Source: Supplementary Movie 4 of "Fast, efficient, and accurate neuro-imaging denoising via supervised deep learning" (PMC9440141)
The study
The authors train a neural network on pairs of low- and high-laser-power still images of C. elegans, taken from immobilized animals, and test it on noisy fluorescence images and calcium recordings.

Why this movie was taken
It is the test on a freely moving animal. A larval stage 4 hermaphrodite of strain OH16230 moves between two agar pads while the stage is shifted to keep it in view. Ventral cord motor neurons are imaged; their nuclei carry the calcium sensor GCaMP6s (green, brighter when calcium rises). Left panel ("Noisy"): raw frames at low laser power. Right panel ("Deep Denoised"): network output for the same frames, each processed independently. Each frame is a maximum projection of 20 planes 1 µm apart, 10 ms exposure, 20× objective. The label t runs from 1 to 500, apparently a frame count; the real time interval is not given. Scale bar 10.4 µm. Toolbar icons at top right of the first frame are a software overlay.

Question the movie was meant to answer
In a freely moving animal, how does the network output compare with the raw frames, and can the neurons and their brightness be followed over time in each?

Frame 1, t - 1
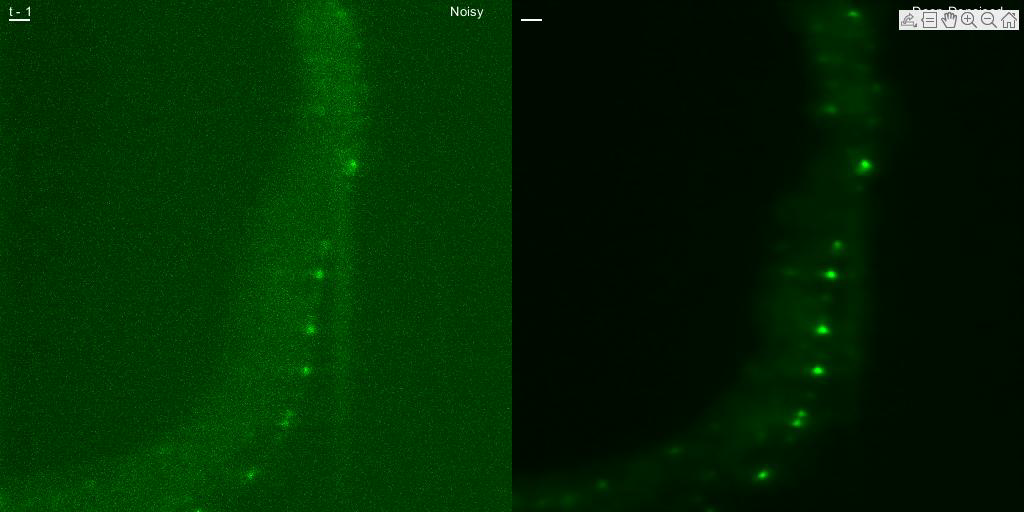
The ventral nerve cord motor neurons of a crawling L4 worm are caught here in the middle of a body bend, seen as a row of GCaMP6s-filled nuclei strung along a curved trunk. In C. elegans, cholinergic motor neurons excite body-wall muscle on one side while GABAergic ones relax the opposite side. Alternating dorsal and ventral contraction sends a bending wave along the body, with A-type neurons mainly serving backward and B-type forward movement. Calcium enters as these cells depolarize and reaches the nucleus, so the nuclear sensor reports activity in a compact spot, though more slowly than the voltage changes.

The nuclei appear to follow the outer side of the bend, beside the body's hazy glow (probably largely gut autofluorescence). If so, the ventral muscle there is stretched and the dorsal muscle shortened. Several nuclei stand well apart, while one pair nearly touches. Their brightness differs, but one frame cannot separate calcium from sensor expression or depth.

The brightest nuclei are visible in both panels, whereas fainter ones almost merge with noise in the raw frame and are distinct only in the network output. The test is whether each cell's identity and brightness survive as the worm moves.

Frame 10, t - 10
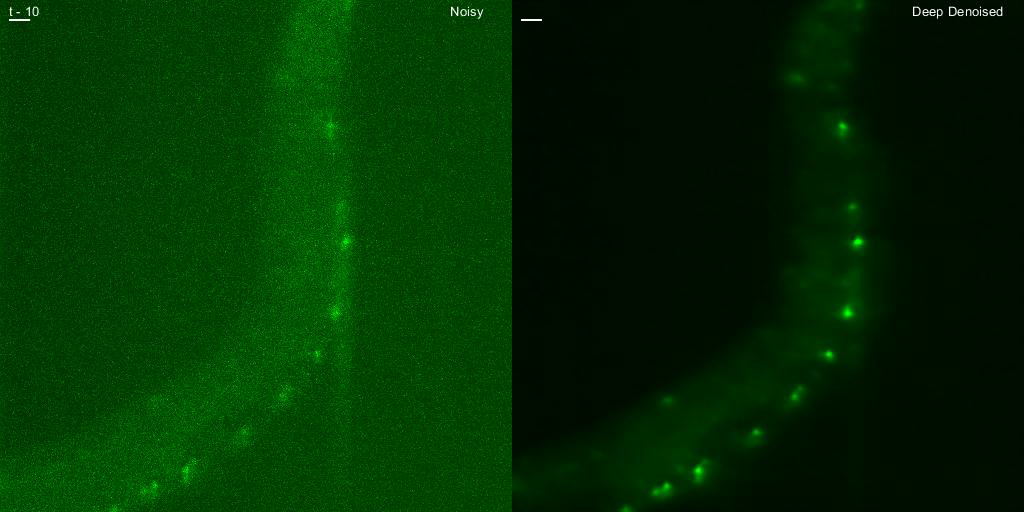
The bending wave is moving along the worm's body past the motor neurons, as expected of a crawling animal. The region of strongest curvature has shifted several neurons toward the upper trunk: the cord that lay nearly straight there now arcs outward, while the stretch around and below the close pair has straightened. The change is gradual at first, then faster. On the new outer curve, neighbouring nuclei have spread apart by roughly a quarter in one gap, which fits ventral muscle lengthening there, probably as dorsal muscle shortens, though tilt could contribute. Travel direction stays uncertain because the stage moves and the head is unseen.

The nuclei keep their order and pairing, so the cells can be followed, and further neurons enter below. No convincing calcium transient stands out: the uppermost bright neuron and the pair look modestly dimmer, but motion blur or focus could cause this. Raw brightness also rises and falls across the whole field, so it cannot be read directly as calcium.

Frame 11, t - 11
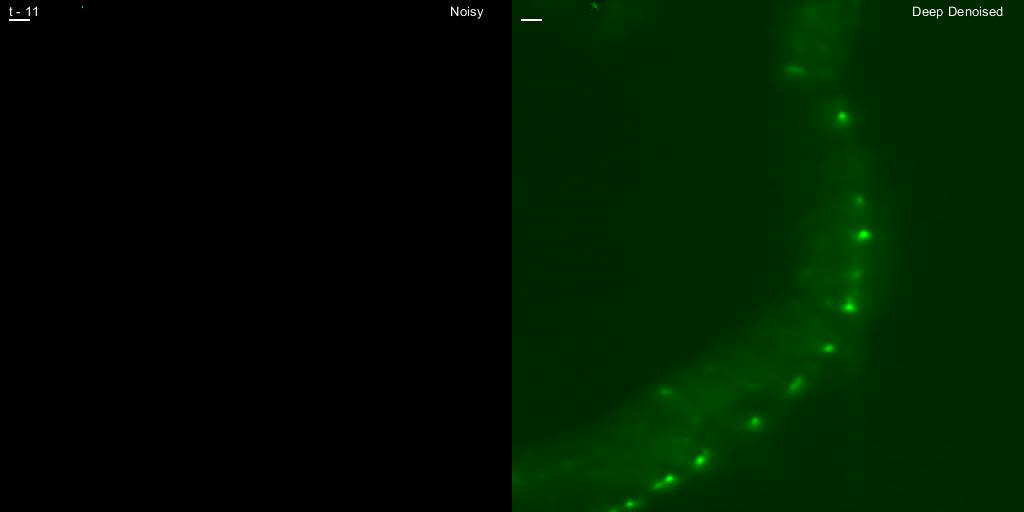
The motor neurons have not fallen silent: one frame on, the network output still shows the same nuclei in the same order along the ventral cord, although the raw panel is black. GCaMP6s and gut autofluorescence would not vanish together through physiology. A single isolated bright speck remains in the raw panel, with a faint counterpart in the output. One extreme pixel, perhaps a detector hit, has therefore probably reset the display range and pushed the true signal to black. The output's raised background also looks like rescaling, so brightness cannot be compared with the last frame.

The worm itself barely changes posture. Most nuclei shift together by about 4–5 µm, which could be crawling or stage movement, while those at the outer curve bulge slightly outward, suggesting the bend is deepening there. A faint spot now shows between two bright neurons, possibly another nucleus coming into focus or lifted by the rescaling, so it is not evidence of a calcium rise.

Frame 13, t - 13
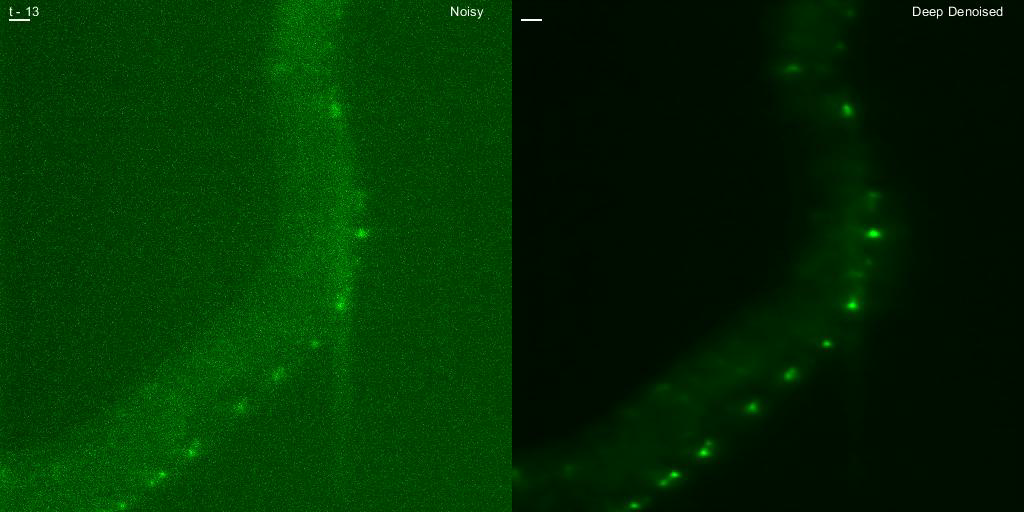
The worm is carrying its body bend further toward the upper trunk. The bright nucleus at the crest of the curve moves outward by about 6 µm, while those on the lower flank shift about 5-7 µm toward the inside, so that stretch of cord goes from bowed to nearly straight. Opposite shifts over these two frames cannot come from stage movement alone, so the body is changing shape. Probably the stretched ventral muscle of the lower flank is recovering its length as the wave passes; one gap there narrows slightly.

The raw panel stayed dark through t - 12, again with one extreme speck, and has now returned with its bright nuclei where the network output places them. That supports a display-range fault, not silenced neurons. A dim spot between the two bright crest neurons is just detectable in the raw frame too, so it is probably a real nucleus. The straight streak below the crest leaves the body, so it is not a neurite.

Cell order is kept, and no neuron shows a clear calcium transient.

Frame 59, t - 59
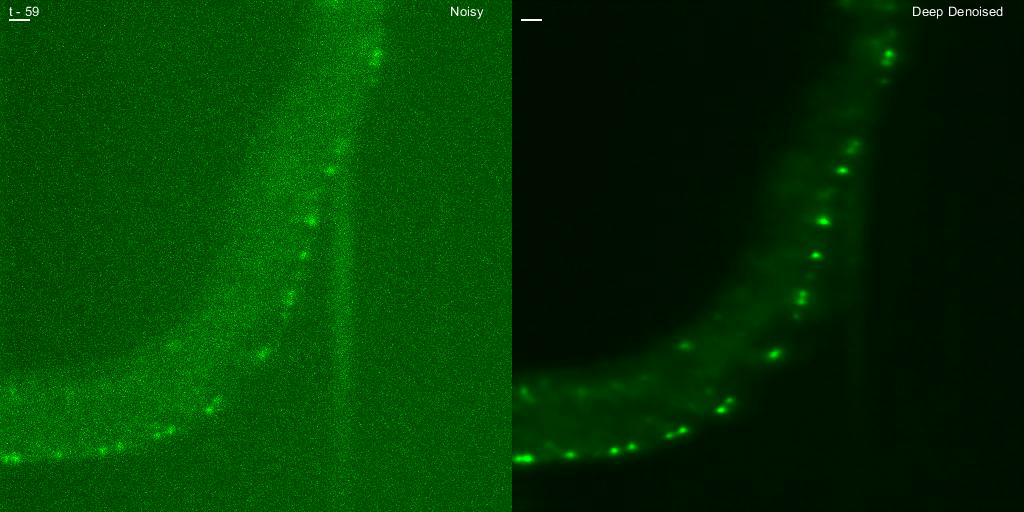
The worm's undulation now shows as a rhythm: about one and a half cycles pass, each lasting roughly 31 frames. An outward bend of the ventral cord sweeps from the lower trunk toward the upper trunk, and a new one then builds below; the current frame catches the second building. The constant wave direction argues against a reversal. If the worm is crawling forward, its head should lie toward the lower end.

The same motor neurons pass through the bend in turn. As it arrives, the gap between the close pair and the single nucleus below it widens from about 25 to 32 µm, while a gap farther up shrinks from about 23 to 17 µm. Both changes recur, so ventral tissue is probably stretching and shortening with each cycle.

That single nucleus also looks brighter, having dimmed at a similar phase in both cycles. B-type neurons can oscillate with bending in other work, but focus and orientation cycle too, so this remains only a candidate calcium rhythm.

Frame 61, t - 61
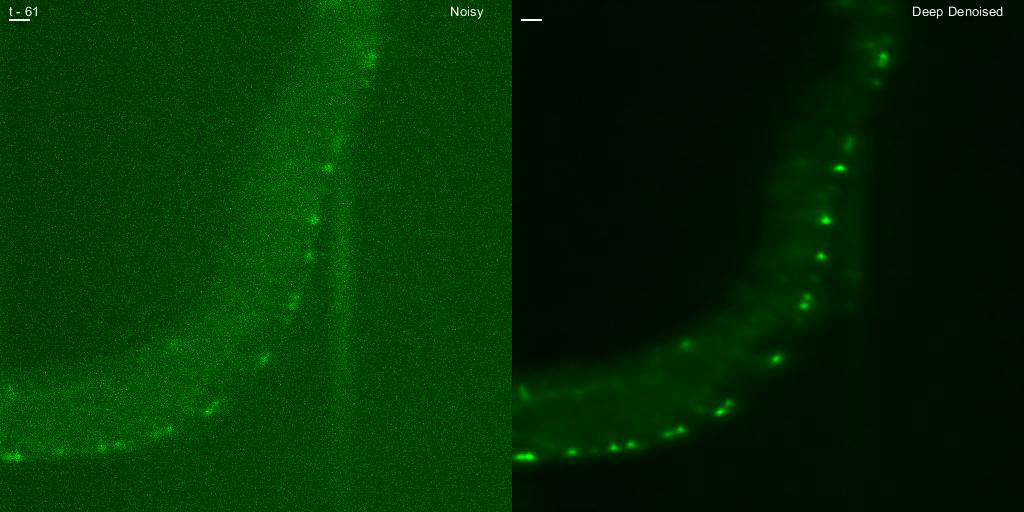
The bending wave is still travelling up the worm's trunk, in the same direction as in the earlier cycles. Motor neurons in the middle of the arc, from the two bright crest nuclei through the close pair, move outward by about 2–3 µm, while those farther up shift inward by a similar amount and the lower cord hardly moves. Stage motion alone cannot produce this pattern. Ventral tissue at the crest is presumably staying stretched, since the gap below the pair holds near 32 µm.

The neurons also persist through a second raw blackout at t - 60, reappearing in the same order. Two isolated extreme specks, away from the ventral nuclei, become dark holes in the network output, so they are probably detector outliers rather than calcium flashes. Such undershoot may explain the raised background here, and possibly at t - 11.

Most nuclei keep similar relative brightness. The nucleus below the pair is still bright, so its possible rhythm is neither strengthened nor weakened.

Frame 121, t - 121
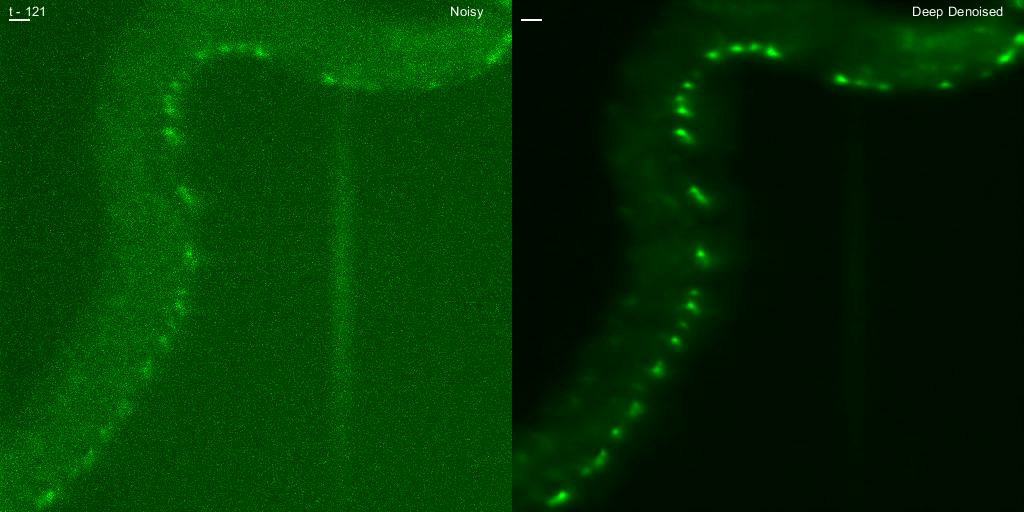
The worm has reversed its wave, probably by shifting drive between its A- and B-type motor neurons through the command interneurons. The outward crest first continues toward the upper trunk. From about t - 76 to 89 the posture then almost holds, nuclei moving about 0.5 µm per frame against roughly 1 µm before. Near t - 90 the crest turns and passes back down the same nuclei: past the close pair, then the single nucleus below it. The nuclei meanwhile advance upward as more enter below, fitting thrust against the wave, although stage shifts contribute.

A deep ventral bend follows down from the upper trunk, placing the cord on the inner curve. The pair-to-single gap falls from about 30 to 13 µm, consistent with strong ventral muscle shortening plus some tilt. A ventral turn ending backward crawling could look like this, so my earlier lower-end head placement is now doubtful.

Before the pause, the single nucleus dims again near t - 71, to about three quarters of its usual brightness relative to its neighbours, in both panels and about 30 frames after its last dip. This strengthens the candidate rhythm, though focus and tilt follow the bend too. By now neighbours share a diagonal smear, probably movement during the 20-plane scan, which weakens brightness comparisons in both panels.

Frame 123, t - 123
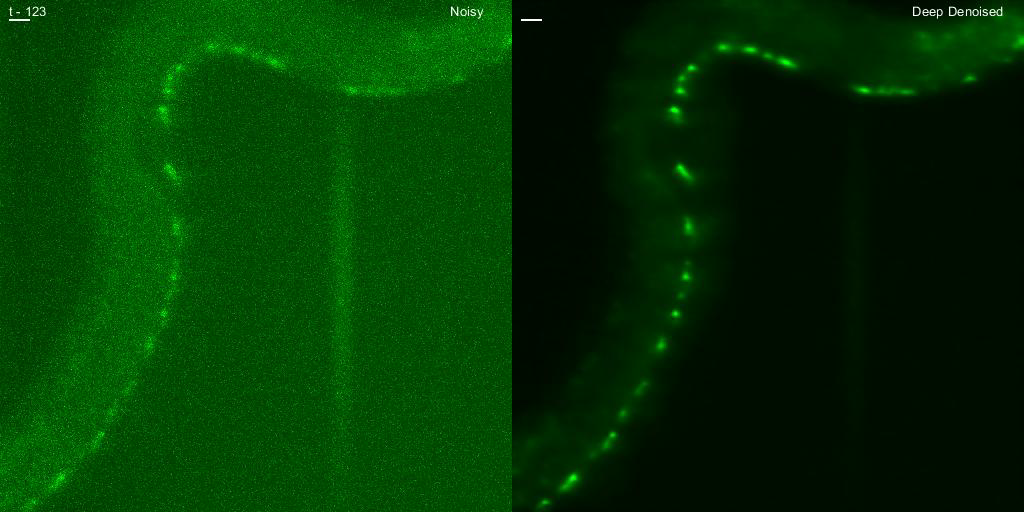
The worm is sliding along its own sinuous path, with motor neurons passing in single file through the ventral bend. Nuclei on the long limb advance about 12–15 µm toward the bend, while those beyond it move about 7–13 µm roughly sideways, away from it. One stage shift cannot produce both directions. The inner curve stays nearly in place as its deepest point passes to the next nucleus below, so the wave still runs backward relative to travel. Pad friction against those bends probably converts muscle contraction into thrust. The head remains unseen, so A- and B-type drive cannot be distinguished.

Streaked nuclei align with this motion, supporting smear during the plane scan. Neighbours along the upper trunk now blend, so their brightness is not a reliable calcium readout, and no clear transient appears.

Cell order survives a third raw blackout at t - 122. The network output then adds a faint patch around an isolated speck outside the body, a likely artefact rather than a neuron.

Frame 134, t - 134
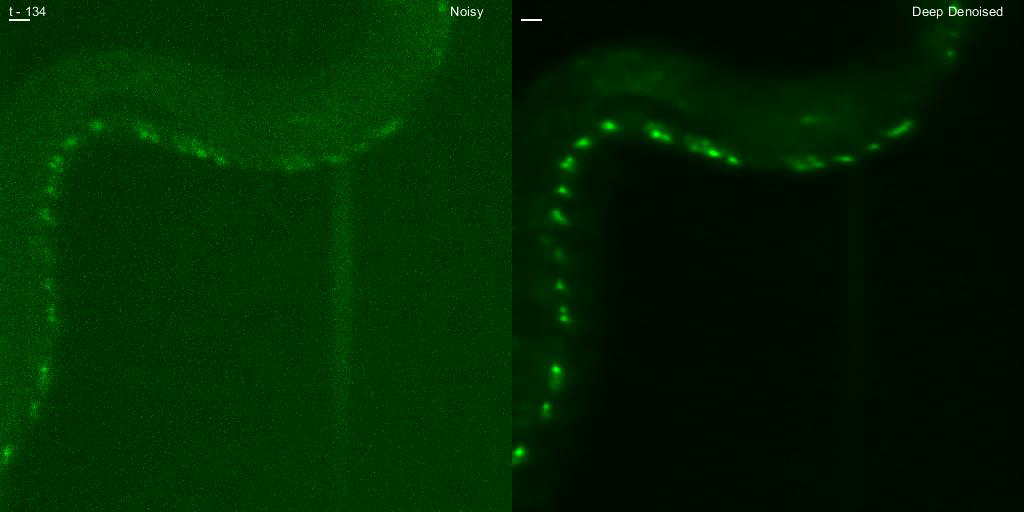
The worm keeps travelling in the same direction, and its ventral contraction passes to new body segments as motor neurons file through the bend. The sharpest point moves past about four nuclei to the streaked one that had been waiting below it. That nucleus's gap to the next neuron behind falls steadily from about 28 to 16 µm. The closely packed cells that led it into the bend spread from about 23 to 41 µm as they leave, mostly after t - 130. Shortening on entry and lengthening on exit fit ventral muscle contracting, then relaxing, segment by segment, probably with dorsal muscle alternating.

Limb nuclei advance about 56 µm toward the bend while those beyond it move away along the other limb. The bend itself drifts across the view, probably from stage shifts.

Cell order holds, though the raw frame barely shows the faintest limb nuclei. The packed nuclei look brightest near t - 130, but overlap and sideways smear could explain this, so no calcium rise is established.

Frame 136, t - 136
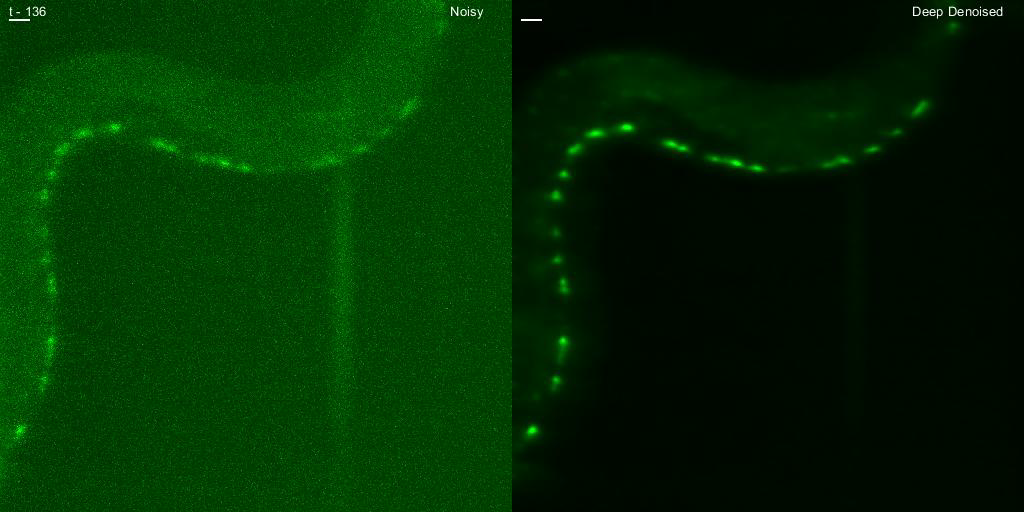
The worm is now following its own path closely: motor neurons slide along the ventral cord's curved track while the track itself stays almost fixed, as expected when the pads resist sideways slip. Nuclei on the lower limb advance about 13–15 µm, those entering the inner bend only about 7–9 µm, and those on the following outward bend about 13–17 µm. This slowing then speeding up supports ventral shortening on entry and lengthening on exit. One gap on the outward curve widens from about 36 to 41 µm, probably as ventral muscle relaxes and dorsal muscle contracts.

The nuclei beyond the bend now smear along the cord rather than across it, consistent with less lateral slip during the plane scan. That elongation makes their apparent brightness unreliable, and no calcium transient is evident.

Cell order survives another raw blackout at t - 135, when the network output places the nuclei at intermediate positions. It also leaves a dark hole at the isolated speck and a faint patch nearby, outside the worm, probably artefacts.

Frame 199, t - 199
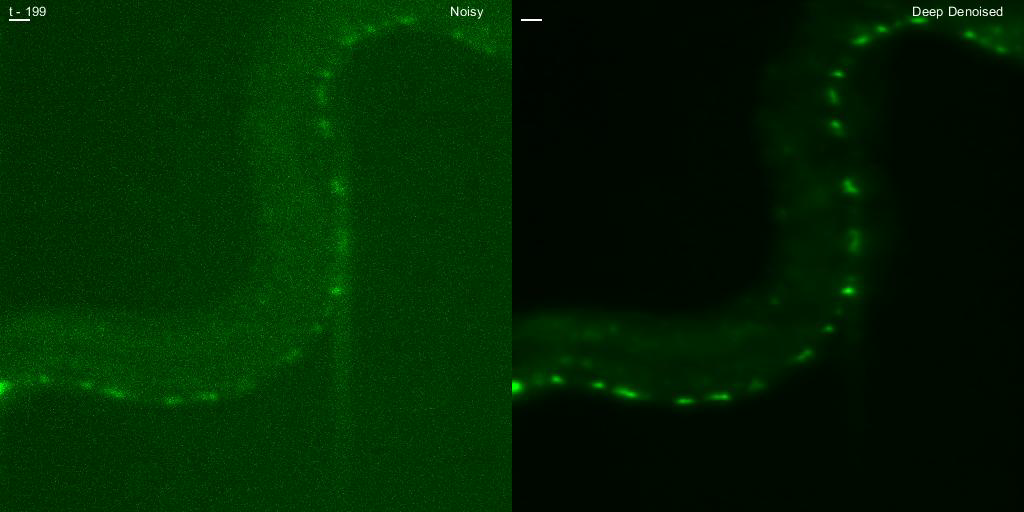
The worm briefly retraces its path, then resumes its earlier travel. A dense cluster of bright nuclei enters behind the limb around t - 138 to 140 as the ventral bend nears it. Between about t - 154 and 159 the motor neurons slide back along the cord by roughly 40 µm, carrying the cluster out of view while more cord nuclei fill the limb. They then advance again: the cluster is back by t - 167, and the bend nears it once more by t - 189. This back-and-forth probably reflects command interneurons switching the balance of A- and B-type motor neuron drive. By now a new ventral bend has formed farther along the trunk, with packed nuclei.

The cluster is probably a ganglion near one end of the cord, trailing during net travel. If it is a head ganglion, the worm is mainly backing up; if a tail ganglion, mainly advancing. Its brightness may reflect crowded cells rather than calcium.

Fast sliding streaks neighbouring nuclei together along the cord near t - 157, in both panels; denoising cannot separate them. They are compact again now, but continuous cell identities and calcium changes are not established across this interval.

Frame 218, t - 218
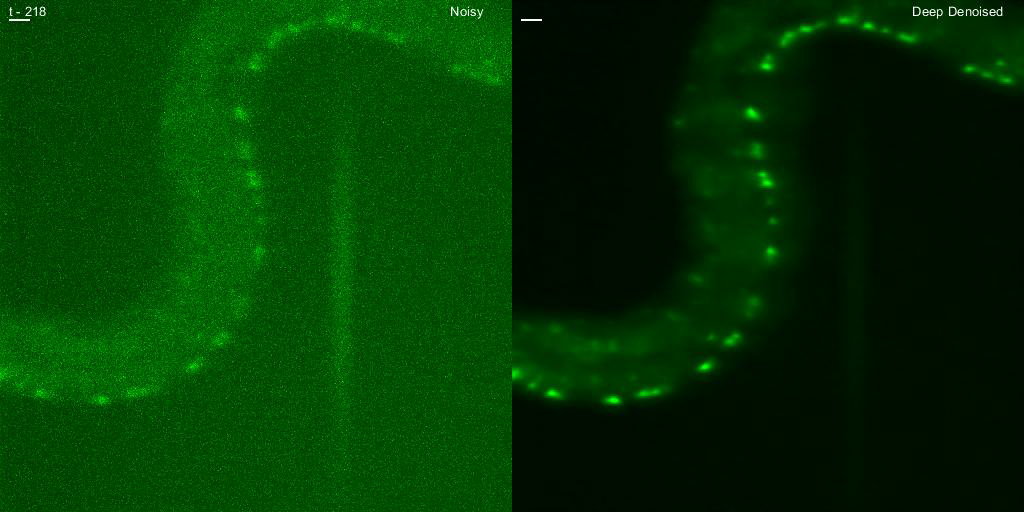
The worm pauses, then slides quickly along its path, so motor neurons again file toward the ventral bend. Limb nuclei barely move until t - 205, then advance about 28–34 µm by t - 209 as the dense cluster enters behind them; they advance more slowly afterward. The later sideways displacement of roughly 40 µm is shared by limb and bend, so it is probably mainly stage recentring, which also carries the cluster out of view.

Three recognizable nuclei can be followed throughout. The distance from the first to the third falls from about 50 to 35 µm as they approach the inner curve, consistent with ventral muscle shortening there, probably while dorsal muscle relaxes.

The cord and gut glow dim together while the bright cluster is present and brighten together once it leaves. Rescaling to the brightest pixels explains this better than a body-wide calcium change. Sideways smear near t - 212 further weakens brightness comparisons, so identity survives better than calcium readout.

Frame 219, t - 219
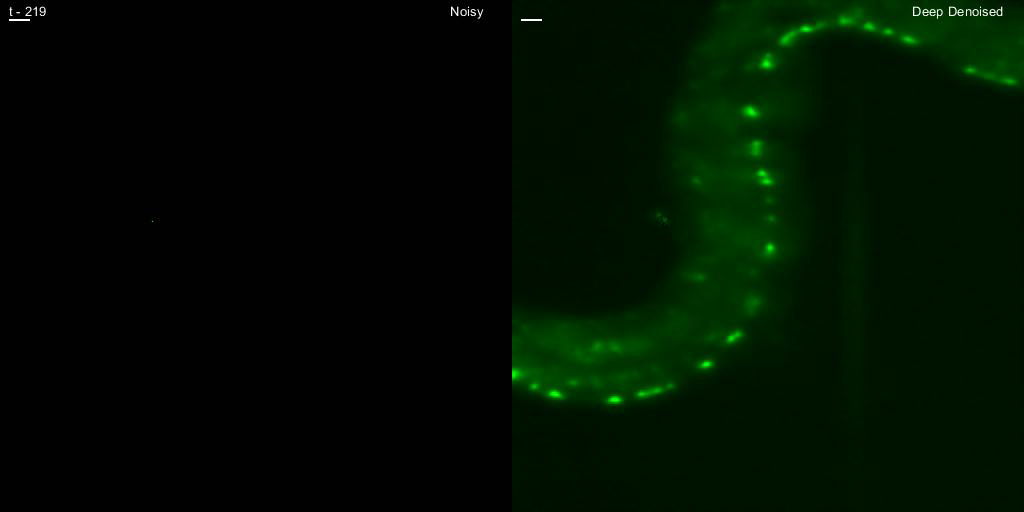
The worm has almost stopped between these frames, with its motor neurons creeping along the existing ventral cord track and no new bend forming. Nuclei on the limb between the bends advance about 1–2 µm toward the ventral bend, those on the outward curve behind them about 1 µm or less, and those in the inner bend hardly move. Their order and spacing are largely kept, so the body-wall muscles are probably holding their contraction pattern for the moment rather than passing it to new segments.

The raw panel is black again except for one isolated speck. The network turns it into a small cluster of spots just outside the worm, which could be mistaken for cells but is probably an outlier artefact.

Gut glow rises along the whole trunk, again pointing to rescaling rather than calcium. Beyond the bend, previously separate nuclei fuse into a line along the cord, probably from sliding during the plane scan, so their activity cannot be read.

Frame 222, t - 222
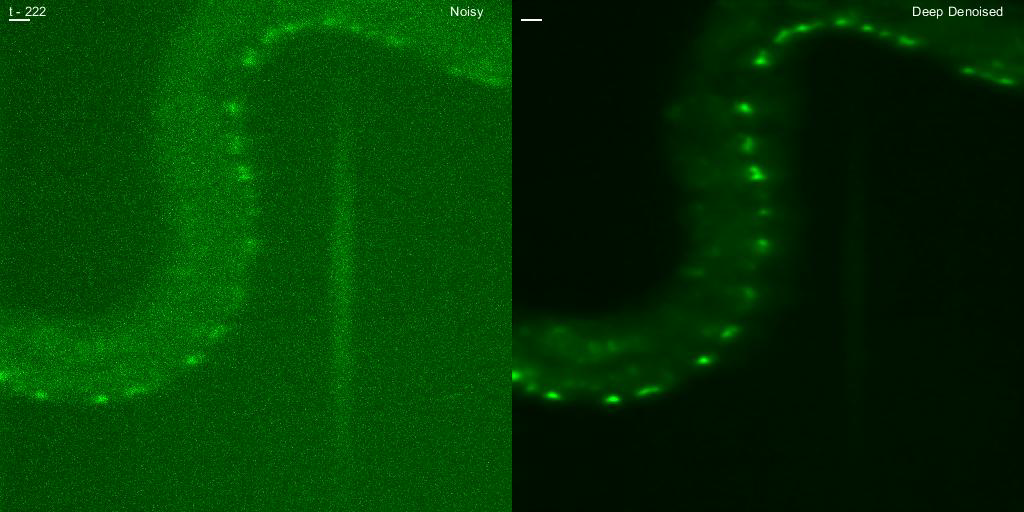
The worm stays nearly paused: its motor neurons keep their order along an almost unchanged ventral cord, so the body wall muscles are probably holding their present pattern of contraction without passing it to new segments. Neighbouring gaps, including about 25 µm between the two nuclei nearest the ventral bend, stay nearly constant. Limb nuclei end about 3–5 µm away, mostly sideways toward the dorsal side, against about 1 µm at both bends. Most of this comes at the last step, when the bends also shift the same way, so stage motion explains much of it. The remaining 2–3 µm could be a slight change in limb shape, but no travelling wave.

Raw signal blacks out again at t - 221, with two isolated specks outside the worm. Gut glow and a very faint limb nucleus strengthen in the output during blackouts and fade when raw signal returns, so this nucleus's dimming is probably rescaling rather than a calcium fall.

